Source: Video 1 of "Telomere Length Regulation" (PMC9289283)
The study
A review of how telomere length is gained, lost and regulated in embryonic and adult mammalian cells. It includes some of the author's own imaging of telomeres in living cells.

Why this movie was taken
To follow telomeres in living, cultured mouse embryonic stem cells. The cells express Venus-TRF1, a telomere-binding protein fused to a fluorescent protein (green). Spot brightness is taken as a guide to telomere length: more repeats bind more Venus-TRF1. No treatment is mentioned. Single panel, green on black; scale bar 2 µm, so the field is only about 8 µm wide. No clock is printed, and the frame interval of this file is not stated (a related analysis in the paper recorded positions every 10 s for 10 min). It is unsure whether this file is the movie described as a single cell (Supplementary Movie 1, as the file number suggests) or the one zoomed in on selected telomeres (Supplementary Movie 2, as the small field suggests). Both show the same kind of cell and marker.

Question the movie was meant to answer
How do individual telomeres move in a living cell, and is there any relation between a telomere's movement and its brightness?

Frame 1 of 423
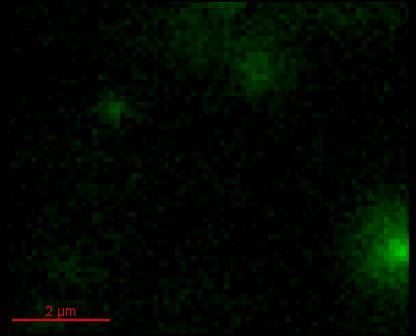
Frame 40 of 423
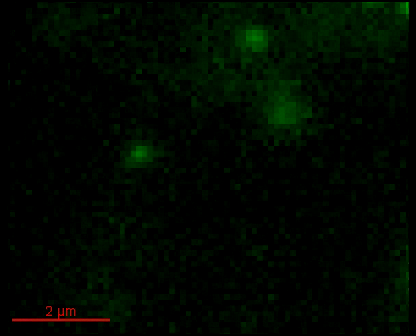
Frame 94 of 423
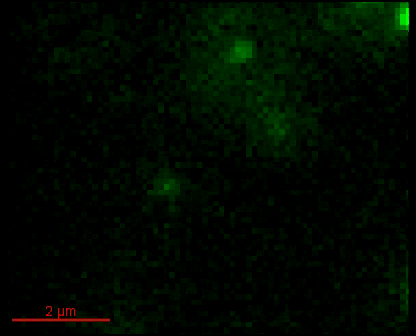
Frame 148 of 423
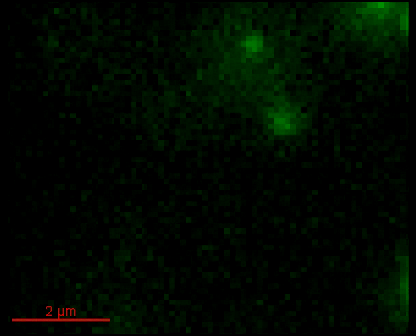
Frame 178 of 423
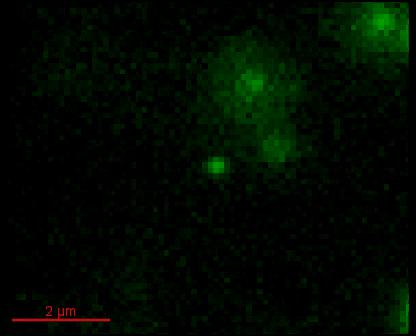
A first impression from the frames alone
Two telomeres alternate in focus for the first half, then can be sharp together. Seen in frames: in most sampled images up to about 217 one is sharp when the other is blurred. The isolated telomere is sharp near 13, 40, 97 and 157–193 while the patch is usually broad. The patch is sharp near 85, 109–121 and 205–217 while the isolated telomere is a haze. Exceptions exist (61, where both are weak, and 133, where both are intermediate). From 229 onward both are often compact together. Inference: this is what two telomeres at a fairly constant depth offset would show if the nucleus or stage moved up and down through the focal plane. The offset would then have shrunk around 217–229. The notes read the focus changes as following no common rule, so this needs a quantitative test. If correct, early vertical motion was largely shared, and a real change in the telomeres' relative depth followed.

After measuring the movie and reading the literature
Two telomeres blur without alternating beyond chance
In one living mouse stem cell nucleus, a faint telomere blurs and sharpens without any measurable alternation with a brighter neighbour, so this movie does not show that the two bob up and down together at a fixed depth difference.

What cannot be tested comes first: there is no depth calibration, one focal plane, and one pair of telomeres in one cell. The other two movies cannot test this pair's focus. The causes of the motion are untested.

The first reader saw two telomeres in a mouse embryonic stem cell taking turns to be sharp, and inferred a nucleus bobbing through focus with the pair at a fixed depth separation that later shrank. That predicts a negative relation between their blur in the first half.

The file holds 141 distinct images, each repeated three times. I fitted the width of both telomeres in all of them. Each spot's total light stays nearly constant as it blurs, so width is a fair sign of defocus.

The single frames described are real, and joint sharpness rises from 4 of 73 images to 45 of 64 after frame 219. The alternation does not exceed chance: first-half correlation is -0.03 (95% -0.29 to 0.23), and a model-free measure gives -0.05. The share of images with exactly one sharp telomere is near that of time-shifted data, with one cut of four close to significance (p 0.08). Sampling helped the impression: the isolated telomere, called a haze at 205-217, is sharp at 208-214.

Of 21 abrupt focus changes of the faint telomere in the first half, 14 came with almost no change in its neighbour, 5 with an opposite change and 2 with a similar one; in the second half 11 of 12 came with almost none. Across frames 109-127 the neighbour stays sharp while the faint one sharpens, fades to a haze and begins to return. A constant depth offset does not produce this easily.

Sideways motion gives mixed support. The faint telomere takes the larger step in 73 of 92 cases. Its steps do not follow its neighbour's in the first half, while the neighbour and the spot above it do move together. In the second half, however, faint and bright steps correlate modestly (0.31 and 0.40), so independence is not complete. Simulations under assumed settings would detect fully shared vertical motion 94% of the time but half-shared motion only 54%.

My reading, for this pair only, is that most of the faint telomere's focus change is unshared. A slow drift bringing neighbours into focus is plausible but weakly supported. The source paper already reports that faint telomeres are the most mobile, and a 2008 study reports independent telomere motion in human nuclei in three dimensions. What is left is a null result for the alternation.

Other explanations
1. Shared vertical motion at constant offset, then a change in offset near frame 220 (first reader). For: 5 of 21 abrupt changes opposite; sharp together 4 of 73 before, 45 of 64 after. Against: r -0.03, 14 of 21 abrupt changes of I with P almost still, offset model no better than null; no step is evident, as I's blurred fraction falls 0.37, 0.17, 0.12 and P's goes 0.65, 0.50, 0.00 over images 0-42, 43-72, 73-136. About 5% as the main cause.
2. A lesser shared vertical component beneath mostly unshared motion. For: later lateral steps correlate (0.31, 0.40), and the test would often miss half-shared motion. Against: no sign in first-half widths; lateral sharing does not show vertical sharing. About 15%.
3. Coarse sampling of the stills made the alternation look regular. For: sharp images of I at frames 208-214 fell between stills. This explains the impression and is compatible with the best explanation.
4. Display artefact, bleaching or changes in binding. Against: nearly constant spot flux through blurring; exact triplicates removed. The clipped black level remains a limit for very faint blurs.

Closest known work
Nearest: PMC2585561 (opened in passages): GFP-TRF1/TRF2 in live human cancer cells, 3D stacks each second for 200 s; telomeres in one nucleus moved independently and variably, shorter ones more. Same: unshared motion of telomeres and greater mobility of faint/short ones. Differs: human cancer cells, true 3D tracking, no pairwise focus comparison. Left as new: only a null result for alternating focus in one pair of mouse ES cell telomeres. PMC9289283 (source, opened): same cells and marker, mobility against brightness. PMC10022681 (opened in passages): human chromosome 19 loci; mentions coherent chromatin motion across the nucleus and higher telomere mobility; no focus pairing. Lisaingo 2014, the cited methods paper, was not found by search.

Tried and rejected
Raw, detrended and differenced correlations of width and peak height; lags of -6 to +6 images; sub-windows 0-42 and 43-72 (detrended 43-72 r +0.33, p 0.13, opposite to the prediction); four sharpness cuts; sign-free constant-offset fit; model-free sharpness; leaving out badly blurred fits; event counts. None gave the predicted negative relation; the nearest was one cut of four at p 0.07-0.08. My earlier claim that the brighter neighbours drift together through focus was narrowed after a check (weak P-U focus relation, fits at bounds). Images 137-140 were left out because P loses focus beside the sharp upper spot. Fits of I with sigma above about 4 mean only 'lost from focus'. Movie 3's zigzag depth tracks look like jumps between planes and were not used.

